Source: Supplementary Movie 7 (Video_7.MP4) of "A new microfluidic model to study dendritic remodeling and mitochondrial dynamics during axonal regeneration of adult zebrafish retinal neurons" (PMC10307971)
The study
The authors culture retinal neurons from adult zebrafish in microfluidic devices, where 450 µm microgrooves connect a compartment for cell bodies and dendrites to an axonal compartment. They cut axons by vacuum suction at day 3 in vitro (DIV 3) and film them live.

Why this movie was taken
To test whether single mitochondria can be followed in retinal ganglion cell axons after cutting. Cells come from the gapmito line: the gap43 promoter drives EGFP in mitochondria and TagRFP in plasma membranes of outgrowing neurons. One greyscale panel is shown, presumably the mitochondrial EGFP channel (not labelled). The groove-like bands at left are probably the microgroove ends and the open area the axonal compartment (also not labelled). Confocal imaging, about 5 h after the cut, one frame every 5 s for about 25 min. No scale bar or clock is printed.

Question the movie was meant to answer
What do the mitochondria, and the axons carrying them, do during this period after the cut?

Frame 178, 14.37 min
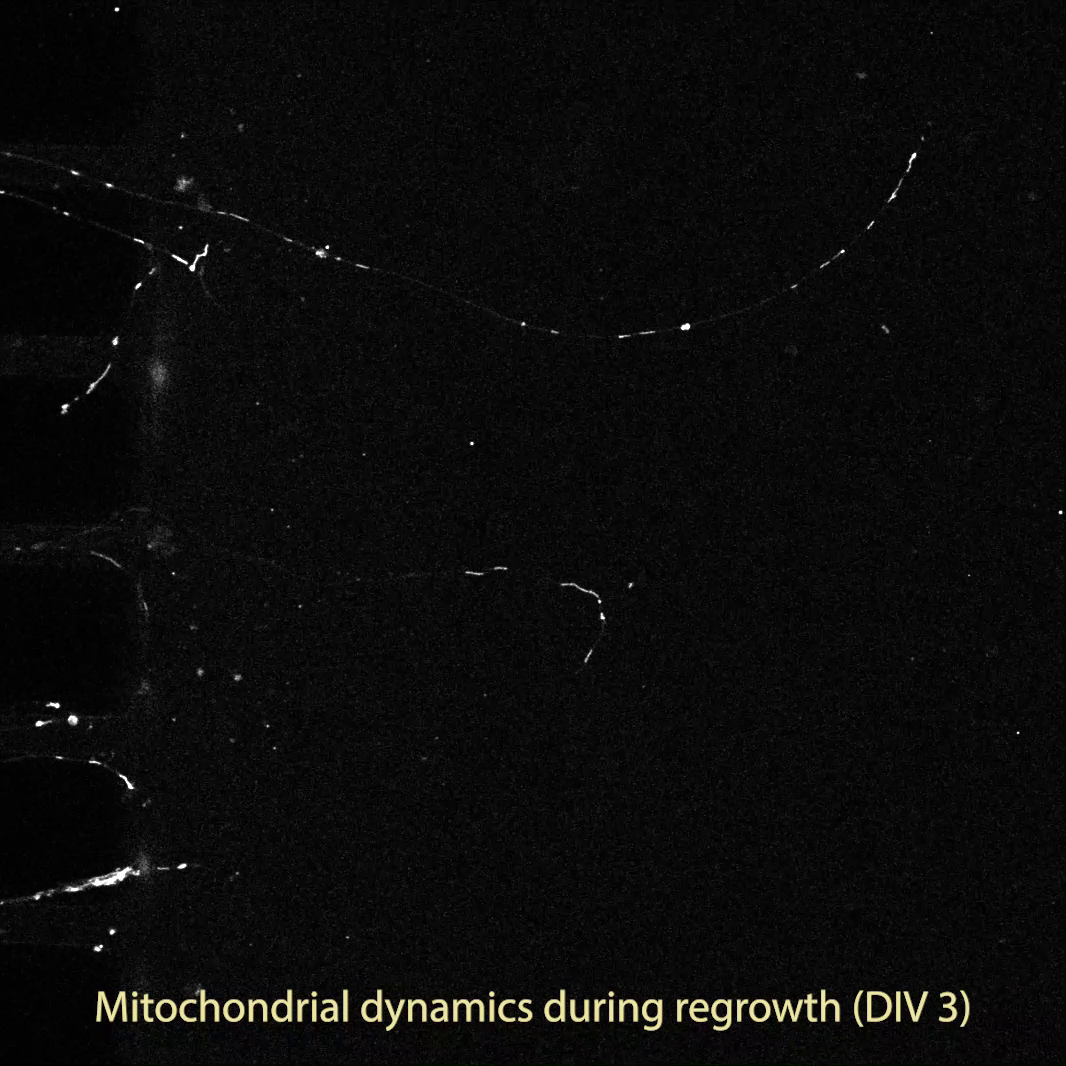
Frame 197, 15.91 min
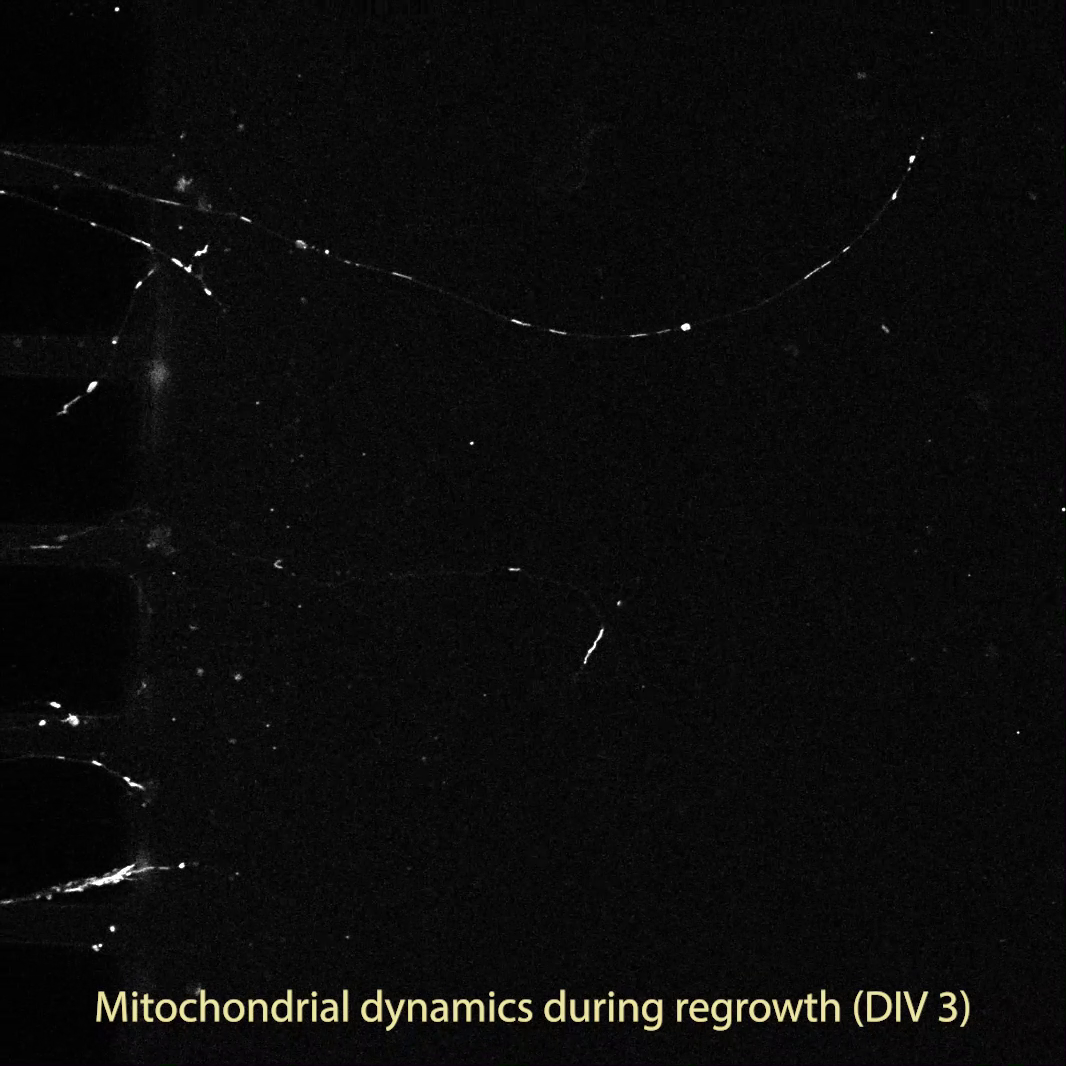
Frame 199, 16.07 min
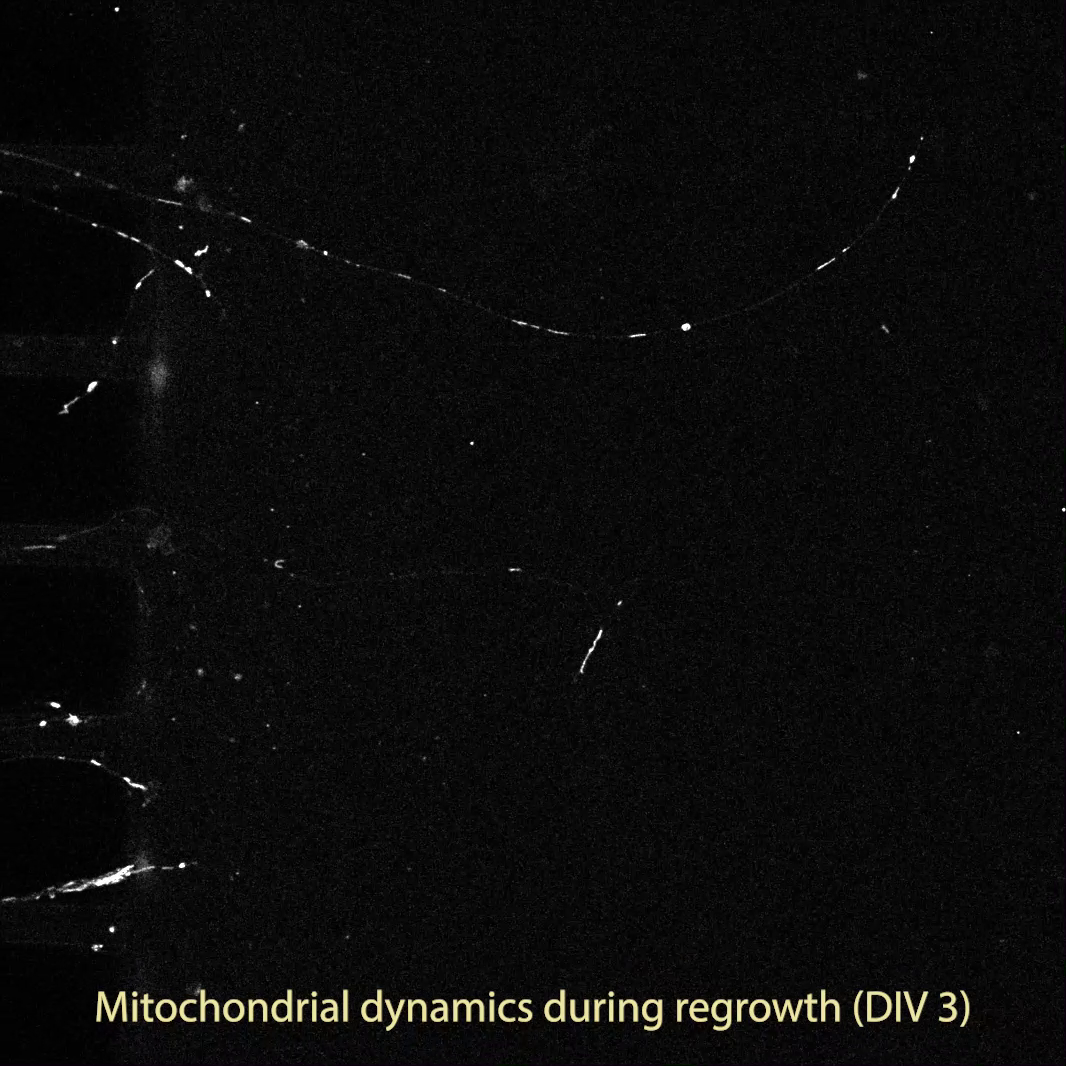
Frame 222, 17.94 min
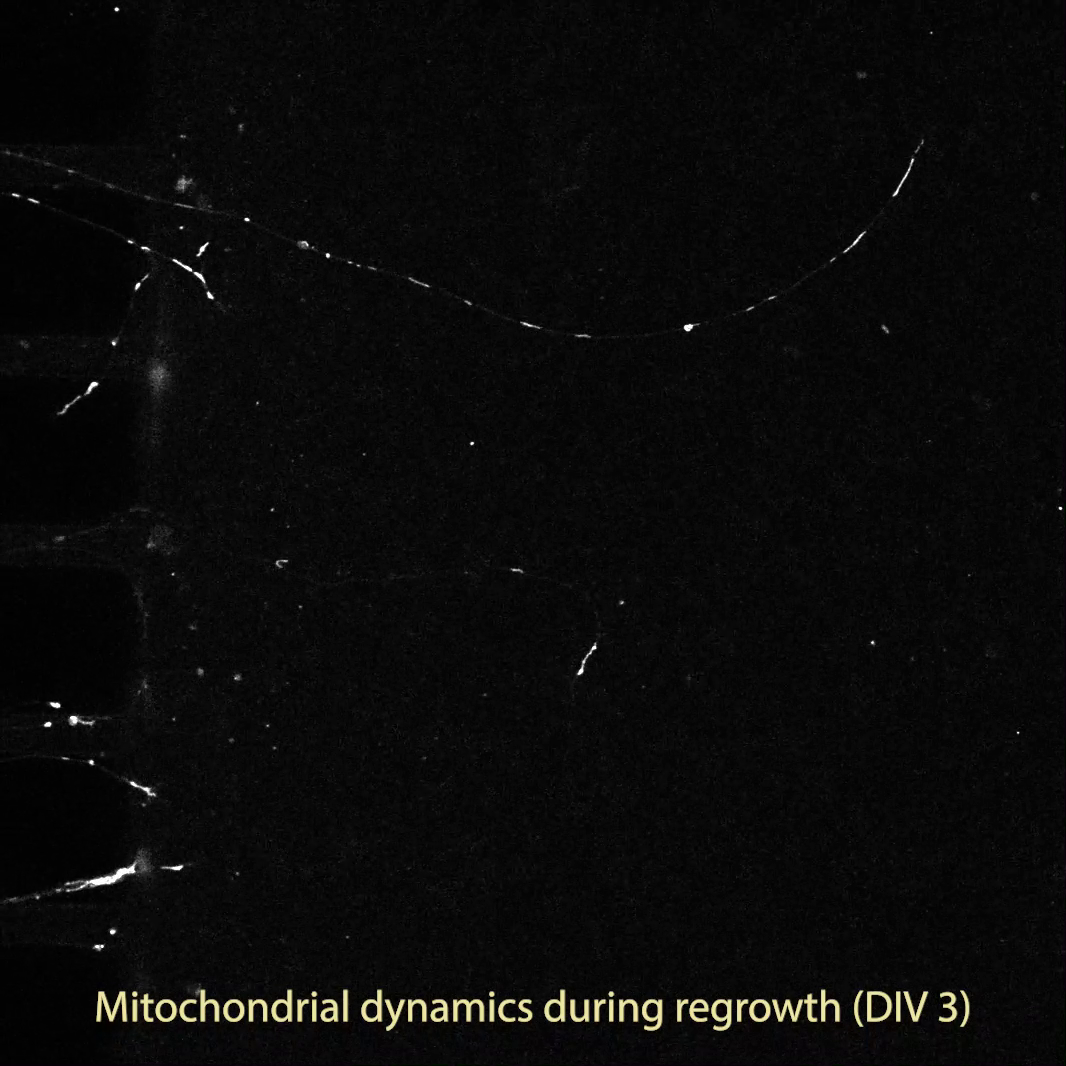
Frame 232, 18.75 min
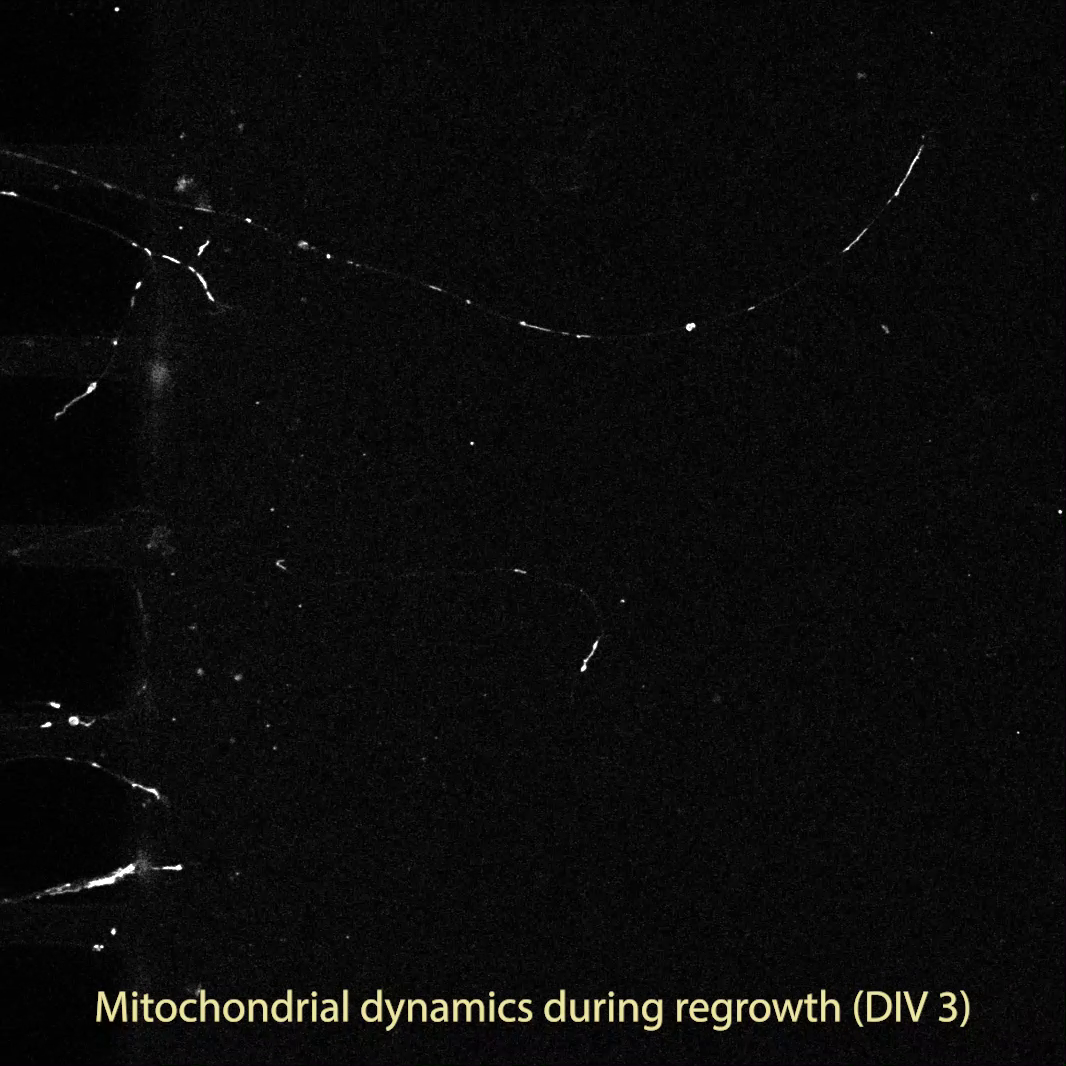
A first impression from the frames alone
The fork appears to be pulled sideways and its corner cut as the turned process extends. Seen: the end of this axon is nearly straight at first and bends sharply at 11-12 min. From about 14.4 min the corner becomes rounder and the path from shaft to turned process cuts across it. The dot on the original heading holds until about 14.4 min, then moves inward and also sideways toward the turned process, before joining the chain at about 19.4 min. Established: growth cones pull on their axons, and axons under tension shorten their path. Inference: the growing branch may tow the fork while the old arm is reeled in, so the dot may be carried passively rather than transported by dynein. That would make the change of ending partly a mechanical contest between two arms.

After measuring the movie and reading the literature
An axon's fork slides sideways toward its branch
In one regrowing fish nerve fibre, the fork slid sideways toward a new side branch for about seven minutes and then stopped, and afterwards a leftover mitochondrion moved back along the old arm, whose faint outline was still visible; what pulled the fork was not tested.

What cannot be tested comes first. The movie has no membrane channel and no force measurement, and it contains one such fork. The movement can be measured; its cause cannot.

Averaged frames show a faint outline of the axon between its bright mitochondria, a weak substitute for a membrane marker. A thin side process is visible within the first few minutes, well before mitochondria bend into it at 11-12 min.

In this one fork, the contour then slides toward the process. Its corner moves from 27 px at 8.4 min to 54 px at 14.9 min, first at 2.2 and then at 6.9 px/min, with no net movement afterwards, although it wobbles back to 48 px and out to 57. At three of three positions further back, the shaft moves 1 px or less, and the stage is stable. The movement is real and local. It is almost over when the first reader's window opens at 14.4 min.

Tension is the likeliest cause, at about 55%. Between frames 155 and 187 the path shortens from 144 to 134 px while the branch tip barely moves. But simple towing by an advancing tip fits poorly: the fastest slide comes during that near-pause, and later advance brings no net shift. A long mitochondrion also passes the corner then, so stiffening of the bend is a live rival.

Reeling-in of the old arm is not supported for frames 162-309. A weak distal spot persists, and the traced arm measures 41, 50 and 48 px. The trace is faint and its end was set by hand, and finer processes further out do disappear earlier, so some early withdrawal is likely. The single dot stays put through nearly all of the slide, moves about 18 px at frames 190-196, parks for about 3 min, and enters the fork at about 236-242. Movement along a persisting arm is the better reading, but withdrawal inside a left-behind membrane tube would look the same, and no motor was tested.

The slide has not been repeated. Video 5 shows a shaft shifting sideways behind one tip over one interval; Video 2 is too sparse and gives no support.

The paper appears to plot this axon in Figure 10, labelled 3 hpi against 5 hpi for the movie, in a one-line kymograph that cannot show a fork. The passages read do not mention it. Tension-dependent movement of axon junctions is known (PMC5478281), as is pulling of the shaft by the growth cone. What remains is one modest, well-timed new case.

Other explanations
1. Microtubule bundle or long mitochondria stiffen and round the bend (about 25%). For: a long mitochondrion passes the corner at about frames 171-190, overlapping the fast phase. Against: slow sliding was under way at 105-150. But a long mitochondrion was already bending into the corner then, so not excluded.
2. Switch between existing filaments or a loop (about 10%). For: a second faint process at frames 79-104 and a faint stub at 186-192. Against: continuous main ridge.
3. Drift, display or focus artefact (under 3%): specks and proximal shaft stay put.
4. Dot carried passively by a shortening arm (about 15%). Against: the arm is not shorter in frames 162-309. Limits: faint trace, end set by hand, and withdrawal inside a left-behind membrane tube would look the same. Distance of the dot to the pre-move arm (0.9-3.5 px) is a weak test because the distal parts of all arm traces nearly coincide.

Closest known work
Nearest opened: PMC5478281 (passages). Same: Y-shaped axon junctions move as tension and adhesion change. Differs: mouse olfactory axons, two axons zippering, not two arms of one tip.
PMC7563147 (opened, passages), review: growth cone pulls its shaft; axons straighten after de-adhesion in chick neurons. No fork shift in the passages read.
PMC4624864 (opened): traction in steadily advancing growth cones; says turning and branching remain to be studied.
PMC8807500 (opened) and PMC4515553 (opened): reviews of neurite mechanics and towing.
PMC3911915 (not opened; search opening only): one branch grows while siblings withdraw, modelled by tubulin competition.
Left as new: one time course of a fork slide during arm choice in a regenerating adult fish retinal axon, with the dot leaving after it. The search covered titles and abstracts only, and older work on branch-point tension may lie outside it.

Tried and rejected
First corner tracing jumped onto the bright dot; repeated with the dot's range masked. Shortest-path tracing took the second faint filament at frames 78-99 and lost the branch tip in some early windows; those points were not used. Tip thresholds failed at frames 93-104, 177-188 and the last window. Upper-axon traces at x 450, 610 and 700 were unusable. Micron conversion not attempted: Figure 10's line path is unknown. Fork-angle force balance rejected because the shaft is curved. Membrane channel and laser cutting cannot be done here.

